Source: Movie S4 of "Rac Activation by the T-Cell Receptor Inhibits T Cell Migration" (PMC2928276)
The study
The authors use human T cells, expanded in culture with phytohemagglutinin and IL-2, to ask how signalling from the T-cell receptor (TCR) affects cell shape, the cytoskeleton and movement, including after the TCR stimulus has been taken away.

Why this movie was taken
It is the treated half of a pair. T cells were kept on plate-bound antibody against CD3 (part of the TCR complex) for 45 min, removed from it, and placed on a surface coated with ICAM-1, a ligand for the T-cell integrin LFA-1. No anti-CD3 is on the surface during filming. The companion movie shows a cell pre-treated with control IgG. This is a single greyscale panel, apparently phase contrast, with no fluorescent marker, centred on one cell. One frame every 3 s for 180 s (60 frames). No clock, labels or scale bar are visible in the first and last frames.

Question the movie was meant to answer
After anti-CD3 pre-treatment, what shape does a T cell have on ICAM-1, how does its outline change over time, and does the cell move?

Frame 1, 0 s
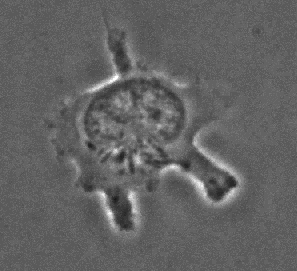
This is a human T-cell blast gripping ICAM-1 through its integrin LFA-1. On ICAM-1 alone, such cells usually polarise, with an actin-driven lamellipodium in front, the nucleus behind it and a myosin-contracted uropod at the rear, and they crawl quickly. TCR engagement normally acts as a stop signal: it activates LFA-1, promotes actin-driven spreading and draws the microtubule-organising centre toward the contact. Here the anti-CD3 is gone, so the movie asks whether the cell keeps a TCR-induced shape or returns to crawling.

At this moment the cell is well spread and has no single front-rear axis. Three stout arms extend in different directions, one beside the nucleus, tapering to a fine thread, and two from the opposite, organelle-rich side. Their dark shafts and bright halos suggest they are thicker than the thin, ragged sheet of lamella that spreads between arms on one flank, dotted with small dark densities along its edge. The large round nucleus sits off-centre; beside it, short dark rods and granules, probably mitochondria and vesicles, fan out radially, as expected if microtubules converge there, though no marker confirms it. One frame cannot show whether the arms are growing, retracting or anchored, nor whether the cell is moving.

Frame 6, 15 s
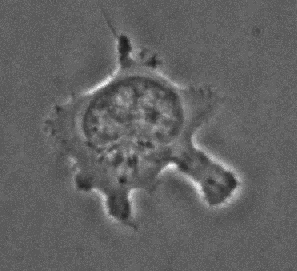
The cell is remodelling its edge on several sides at once without choosing a front: the nucleus stays in place while arms shorten and new protrusions form within seconds. The arm beside the nucleus narrows and draws back, mostly after 6 s, but its thread keeps its outer end, so it behaves like a retraction fibre still stuck to the surface, probably through LFA-1. The arm opposite briefly flares at its tip, then shortens and leaves a thin, bent spike. Actomyosin contraction or loss of actin support could each cause this withdrawal. The third arm holds its length and its end broadens slightly.

Meanwhile, dark ruffle-like densities appear beside the shrinking arm, and a ribbed lamella becomes distinct on the flank above the broad arm by 15 s, suggesting fresh local actin assembly. A small projection between the two lower arms enlarges until 6–9 s, then fades, so protrusions here can be short-lived. The organelles beside the nucleus reshuffle continually, yet the cell body has not moved appreciably.

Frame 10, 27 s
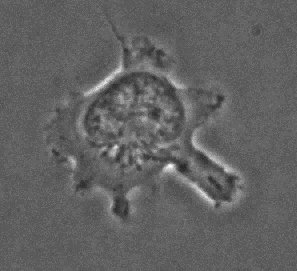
The cell is replacing thick arms with thin lamella at several sites, still without settling on a front. The arm beside the nucleus empties, its dense shaft nearly gone by 24 s, while its thread stays extended, supporting the idea of an adherent retraction fibre. Right beside it, the ruffling patch widens into a sheet, so withdrawal and protrusion occur side by side, perhaps as local Rac-driven actin assembly gains over contraction. The flank lamella also extends, ending in a dense, pointed tip by 27 s. The lower arm keeps shortening and narrowing, and its spike has disappeared by 21 s.

The broad arm persists but loses its clubbed end, becoming nearly parallel-sided, then sprouts tiny spikes at its tip from 24 s, probably actin-rich. Rods beside the nucleus line up radially, one row leads toward this arm, and a rod inside lies along its axis; this fits transport or alignment along microtubules. Despite this remodelling, the cell body barely shifts.

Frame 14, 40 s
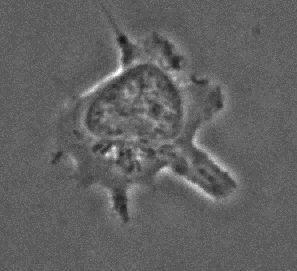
The cell is building up its edge on the nuclear side while thinning it on the opposite flank, a first hint of bias but not yet a stable front. The ruffles beside the thread gather into dense bands from 34 s, probably actin-rich folds. The neighbouring lamella broadens from a point into a blunt sheet, and by 40 s the two sheets nearly meet across the concave edge between them. The far flank's lamella fades and loses its ragged margin, leaving one dense fleck that may mark a residual attachment.

The nucleus edges toward the growing sheets and becomes domed there, while its organelle-facing side flattens. Pulling by the new protrusions or pushing by rear contraction could both do this; the shift is small.

The emptied arm was not finished: its base thickens again from 34 s, while the thread stays anchored. The lower arm tapers back into a short spike. The broad arm loses its tip spikes by 34 s and shortens slightly, with rods still aligned inside, so it is not leading movement.

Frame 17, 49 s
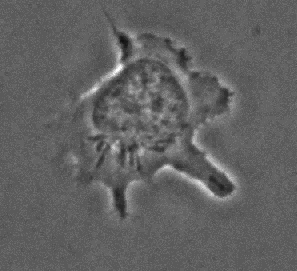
The cell is consolidating its nuclear side into one nearly continuous lamella, strengthening the bias seen at 40 s. The flank sheet pushes out and rounds by 43 s, then grows small teeth along its margin. The ruffled sheet beside the thread loses its thick folds by 49 s and spreads as a thin, scalloped veil, closing most of the gap between them. Probably branched actin assembly now extends along a wider edge, with folds flattening onto ICAM-1.

The nucleus follows by less than a tenth of its width and rounds up as its organelle-facing border blurs. On the opposite flank the dense fleck fades sharply at 43 s but leaves a faint trace, so any attachment there has probably weakened rather than gone. The thread and lower spike also hold on, and may restrain movement.

The rods draw out into a parallel, radial fan. In the broad arm, a rod shifts outward while the shaft thins and the tip swells without advancing, consistent with microtubule transport or cytoplasm squeezed tipward, rather than protrusion.

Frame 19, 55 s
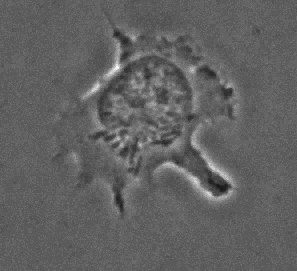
The cell keeps its nuclear-side bias, spreading along that edge while the opposite flank stays thin and does not advance, though no single stable front has formed. On the nuclear side the flank sheet widens toward the broad arm, and the veil's thick rim breaks into scattered patches as its edge creeps outward, probably as actin folds form and flatten within seconds. On the opposite flank the faint trace of the fleck becomes slightly clearer from 52 s in its old place, but the margin around it does not move out, so a lingering attachment is more likely than new protrusion.

The lower arm's base loses its bright borders by 55 s, as expected if it flattens into thin lamella, yet the spike's tip scarcely moves and probably remains attached. The nucleus slips about another twentieth of its width toward the larger sheets. The rods on its far side swing from a parallel fan into short, oblique rows against its border, leaving the cytoplasm behind them nearly organelle-free; internal flow or microtubule movement could do this. The broad arm's tip narrows and draws back slightly, so it still does not lead.

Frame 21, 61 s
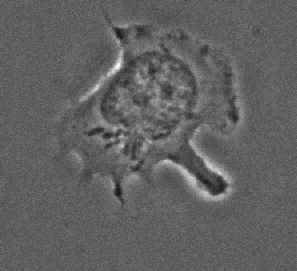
The cell is extending its nuclear-side bias: actin-driven spreading there now coincides with withdrawal on the opposite flank. By 58 s a thin margin has pushed out beyond the patchy rim, and by 61 s the two sheets form one broad arc with a long dense band along its outer edge, probably folds or ruffles in fresh, actin-rich lamella. The arc also widens toward the broad arm, and the veil rises between the thread's base and its neighbour.

The nucleus shifts about another twentieth of its width the same way. Across the cell, the far fleck's trace fades, the margin turns scalloped and the lower spike shortens. Its tip now draws back, so the attachment proposed at 55 s is weakening or sliding. The smooth concave edge below the thread lengthens, as expected for membrane under tension between adhesions.

The rods splay into a fan again, converging near the nucleus, as if from a microtubule-organising centre. The broad arm persists, its tip barely retracting, so polarisation remains incomplete.

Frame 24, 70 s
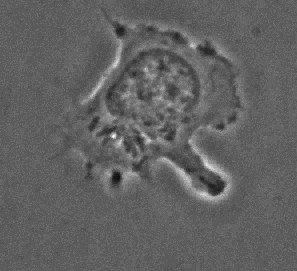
The cell is strengthening its nuclear-side bias mainly by releasing attachments opposite, while the leading lamella fills in more than it advances. By 67 s the veil and flank sheet share a nearly continuous rim studded with dense patches, and the long band seen at 61 s has broken up, so these are probably short-lived actin folds. The nucleus shifts about another twentieth of its width toward this lamella.

Across the cell, the lower spike loses its fine tip by 67 s and rounds into a compact, haloed knob drawn toward the body. This fits loss of adhesion followed by contraction or elastic recoil, supporting the weakening suggested at 61 s. Faint fibres trail from the neighbouring margin by 70 s, perhaps retraction fibres.

The outer rods swing to a steeper angle, and phase-bright granules, probably vesicles or lipid droplets, appear among them from 64 s. The long thread holds, and the broad arm widens mid-shaft without lengthening, so crawling still has not begun.

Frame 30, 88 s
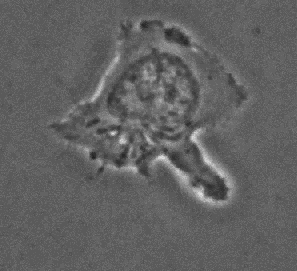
The cell now protrudes on opposite sides at once, so its nuclear-side bias is lost: the side that was withdrawing at 70 s grows a new protrusion while the nucleus stops advancing. Opposite the flank sheet, the ragged margin that carried faint fibres extends a thin lamella from about 79 s, which becomes a clear pointed triangle by 85–88 s. Some of those fibres may therefore have been early protrusions rather than purely retraction fibres. A few rods lie within the triangle, so organelles can occupy new territory quickly.

The long thread is no longer visible by 76 s, probably because its adhesion released. Its dense base persists until 85 s, then breaks into a ragged corner. The lower knob is drawn into the margin by 88 s, consistent with contraction reabsorbing the old arm.

The flank sheet has not withdrawn in exchange. It turns from a rounded arc into an angular one whose corner edges outward by less than a tenth of a nuclear width from about 82 s, and its lower edge becomes very thin toward the broad arm, probably flattening onto ICAM-1. Rods on that side gather into curved rows along the nucleus. The broad arm's tip roughens and advances slightly, but the cell stays in place.

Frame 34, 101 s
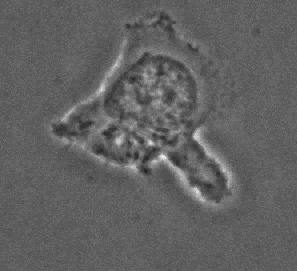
The cell is shifting protrusion away from the flank sheet and toward the neighbouring veil, so even its favoured side has no lasting leading edge. The flank sheet loses its dense angular corner by 95 s, and its visible margin falls back by about a sixth of a nuclear width to scattered, faint specks. The remaining lamella may be collapsing or lying very thin on ICAM-1; phase contrast cannot separate these. The veil instead narrows and pushes outward, most clearly from 95 s, with a ragged dense rim that probably marks renewed actin folding.

The pointed triangle stops advancing: its fine tip blunts into a dense, haloed end by 98 s while the nearby fibres disappear and the adjoining margin smooths. This fits lost adhesion and rising tension, and shows that the triangle too was a transient front.

The broad arm widens and clears internally from 98 s, with small spikes at its tip but almost no lengthening. The rods break from curved rows into shorter clusters, and the nucleus flattens along the concave edge without real displacement.

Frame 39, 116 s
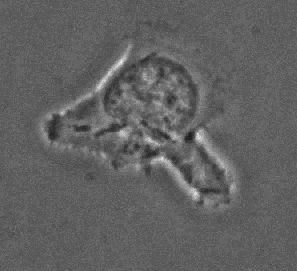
The cell is turning from broad lamella toward two opposed arms, with organelles lining up between them, so it is becoming bipolar rather than choosing a front. The veil's dense rim breaks up from 107 s and is almost gone by 116 s, leaving faint specks beyond the nucleus. The actin folds have probably disassembled or flattened; phase contrast cannot show whether a very thin sheet remains.

Meanwhile, the triangle's tip widens into a dense crosswise band and edges outward, so the blunting at 101 s was a pause rather than the end of its protrusion. The broad arm adds a thin, toothed margin beyond a rod lying across its end, a small gain that probably reflects local actin assembly.

Clustered rods straighten into a row toward the triangle from 107 s, and another row slants toward the broad arm by 116 s. Alignment along microtubules or tension between the arms could explain this. The nucleus rounds up with a clearer organelle-facing border, but it does not travel.

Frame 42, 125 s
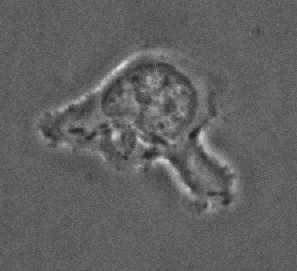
The cell deepens its two-armed shape, spreading at both arm tips while its nuclear side draws in. The triangle's crosswise dense band tilts by 119 s and breaks into patches by 125 s as the tip edges outward, probably a ruffle flattening or disassembling. The broad arm grows a ragged foot at one corner of its tip, while its flank toward the old flank sheet curves inward, as expected for membrane tensed between adhesions.

On the old veil side, a bright-edged, smooth border closes over the nucleus by 125 s. The nucleus slips back slightly toward the arms, as if pulled by them or pressed by cortical tension. Next to it, a thin dense edge sharpens beside the broad arm's base, suggesting that very thin lamella persisted on that flank or is regrowing.

The rod row toward the triangle breaks up, and organelles cluster around a bright granule beside a newly notched nuclear border. In lymphocytes such notches often hold the microtubule-organising centre, so it may lie there. The cell still does not crawl.

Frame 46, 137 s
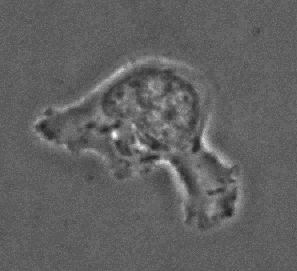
The cell is now putting most of its protrusion into the broad arm while the old flank sheet and nuclear side withdraw, so its two-armed shape is becoming lopsided. The ragged foot creeps forward from frame to frame after 125 s and faster after 131 s, so that by 137 s the arm's tip has gained about a sixth of a nuclear width and widened into a toothed edge with dense patches. The crosswise rod barely moves as the edge passes it, so this is probably new actin-driven lamella rather than the arm sliding forward.

The last dense edge of the flank sheet fades by 131 s, leaving a smooth, concave border, as expected once adhesions release and cortical tension takes over. The nucleus follows toward the foot by less than a tenth of its width, and its notch blurs. Pulling from the arm or rear contraction could drive this.

The triangle narrows to a dense point with only a slight gain, and its margin curves inward, isolating a small knob between the arms. Directed crawling is possible, but earlier biases reversed.

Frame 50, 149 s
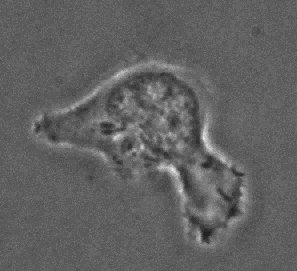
The cell keeps investing in the broad arm while the triangle narrows behind it, so the lopsidedness seen at 137 s has now lasted longer and looks more like an emerging front. The foot's tip advances by roughly another sixth of a nuclear width, mostly by 146 s. From 143 s its rim gathers into dense, toothed patches with a blunt prong at the end, probably actin-rich ruffles or small spikes.

Contents begin to follow the edge. A dense body at the arm's neck moves into its base from 143 s, and the crosswise rod swings oblique as the foot widens, consistent with forward cytoplasmic flow or microtubule transport. The nucleus shifts only about a twentieth of its width the same way.

The triangle's ragged lower margin smooths by 143 s and its rods draw back toward the nucleus, as expected under rising cortical tension. The knob between the arms flattens and fades. Yet the triangle's tip holds its place, probably still adherent, so the cell is stretching more than crawling.

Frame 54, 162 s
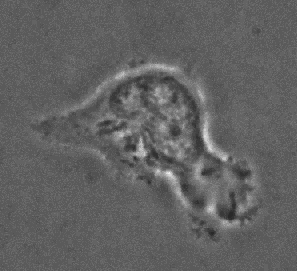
The cell is turning its emerging front sideways: the broad arm gives up its tip and spreads along its outer flank instead. The terminal prong widens into a dense band by 153 s, which tilts and then, between 159 and 162 s, breaks into faint specks beyond a new bright border about a fifth of a nuclear width further back. This fits a collapsing actin ruffle, though a very thin lamella may remain among the specks. Meanwhile the outer margin advances by about a sixth of a nuclear width and becomes toothed, so protrusion continues but its direction has changed within seconds.

The oblique rod swings nearly parallel to this margin, and the dense body at the arm's neck moves slightly deeper, consistent with cytoplasm following the foot. The nucleus shifts only about a twentieth of its width that way.

The triangle loses its dense tip patches and much of its halo, most clearly from 159 s, so it is probably thinning as contents drain out. Its point still stays in place, likely adherent. Tiny specks reappear beyond the nucleus, hinting at weak protrusion there.

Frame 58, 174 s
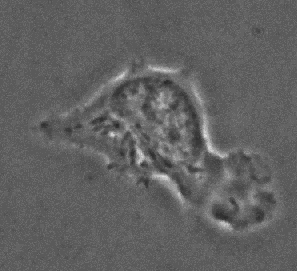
The cell pushes its broad arm further sideways while the opposite tip starts to give way, so it comes closer to a front and rear than at any earlier point, yet its body stays put. The arm's outer margin advances by about a fifth of a nuclear width, mostly from 168 s, and its toothed edge rounds into a scalloped foot with scattered dense patches, probably actin ruffles. The faint specks beyond the old tip are gone by 171 s, so that lamella most likely collapsed.

The triangle's point condenses into a dense spot by 171 s and draws back by roughly a tenth of a nuclear width, leaving a faint trace beyond it. This fits weakening adhesion under contraction, although it is far from a uropod's release.

The nucleus barely moves. Beside it, the rods re-form a radial fan, consistent with microtubules converging there. The bright border beyond the nucleus becomes interrupted near small specks, suggesting weak protrusion there too, so spreading is still not confined to one side.

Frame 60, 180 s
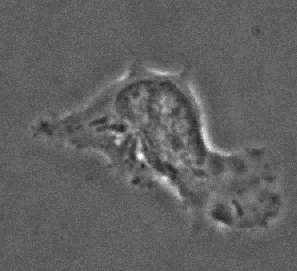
The cell ends the movie still spreading from more than one place, so the front-rear axis suggested at 174 s has not matured. The broad arm's foot flattens and fills out: its upper outer corner extends, its outer margin gains only slightly, and much of its internal contrast fades, as expected for thinning lamella with a few dense, probably actin-rich patches at the rim.

The opposite tip stops withdrawing. By 180 s its dense spot has become star-shaped with short spikes, which weakens the earlier reading that this end was giving way; it probably remains attached and is protruding again.

The nucleus slips about a twentieth of its width toward the broad arm and elongates that way. Rods converge more sharply on its indented border, strengthening the case for a microtubule-organising centre there.

Across these three minutes, the cell repeatedly rebuilt its outline with little net travel. Attributing that to earlier TCR signalling requires the IgG control.

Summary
This T-cell blast probably holds ICAM-1 through LFA-1, pushes its edge out by actin assembly and withdraws it by contraction or tension; none of these molecules was labelled. At 0 s it had three stout arms and no single front. Until about 49 s, two arms shrank while lamella spread beside the nucleus. That bias continued to 70 s as attachments opposite weakened and withdrew, then was lost by 88 s, when a pointed triangle grew on the withdrawing side while the nuclear-side lamella was still at its widest. From about 95 to 137 s that lamella faded, leaving the triangle and the one persistent arm as opposed extensions. From 125 s that arm grew a ruffled foot, which first lengthened, lost its tip at 162 s and then spread sideways, while the triangle's tip stayed nearly fixed. The nucleus moved about a quarter of its width toward the nuclear-side lamella by 70 s, paused, then moved back and toward the foot, mostly after 116 s, ending about a third of its width from where it began and elongated toward the foot. The cell mostly stretched and remodelled.

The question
The cell is spread and irregular, changing from three-armed (0 s) to broad-fronted with an arm (49–88 s) to two-armed and lopsided (137–180 s). Its outline changes within seconds as protrusions form, stall and withdraw at several sites. It moves little: the nucleus reverses once, and although the border beyond it follows the late foot by about a fifth of a nuclear width, the opposite tip holds. In the IgG companion, a cell with a front and a trailing rear carries its nucleus about two and a half nuclear lengths in 45 s. The movie answers shape and outline clearly for this cell. It answers movement only partly, because three minutes may end just before crawling starts. One cell per condition cannot show that anti-CD3 caused the difference; that needs many cells.

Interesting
1. Protrusions compete. Growth on one side often accompanied withdrawal elsewhere (61–70, 137 s), but both sides also extended together (82–88 s). Limited actin regulators or membrane tension could couple them. Confidence is moderate; edge-velocity maps with Rac and tension sensors would test it.

2. Rear release may limit crawling. The foot gained about half a nuclear width from its 0 s tip position, yet the triangle's point barely retreated (137–180 s), even as the border beyond the nucleus drew in. Persistent LFA-1 adhesion or weak contraction at that point could explain this; in other T cells, detaching the rear needs Rho signalling (PMC2808253). Confidence is low to moderate; interference reflection imaging, active-LFA-1 reporters and acute LFA-1 blockade would separate them.

3. Rods converge on an indented nucleus. The fan at 0 s and the sharper one at 180 s suggest a microtubule-organising centre between the arms, with probable mitochondria along microtubules. In the companion movie of another anti-CD3-treated cell, EB3-GFP marks a single centre beside the nucleus with microtubules radiating to the edge. Confidence is fairly high for convergence, moderate for identity here. Live tubulin, centrin and mitochondrial labels, with nocodazole, would test it.

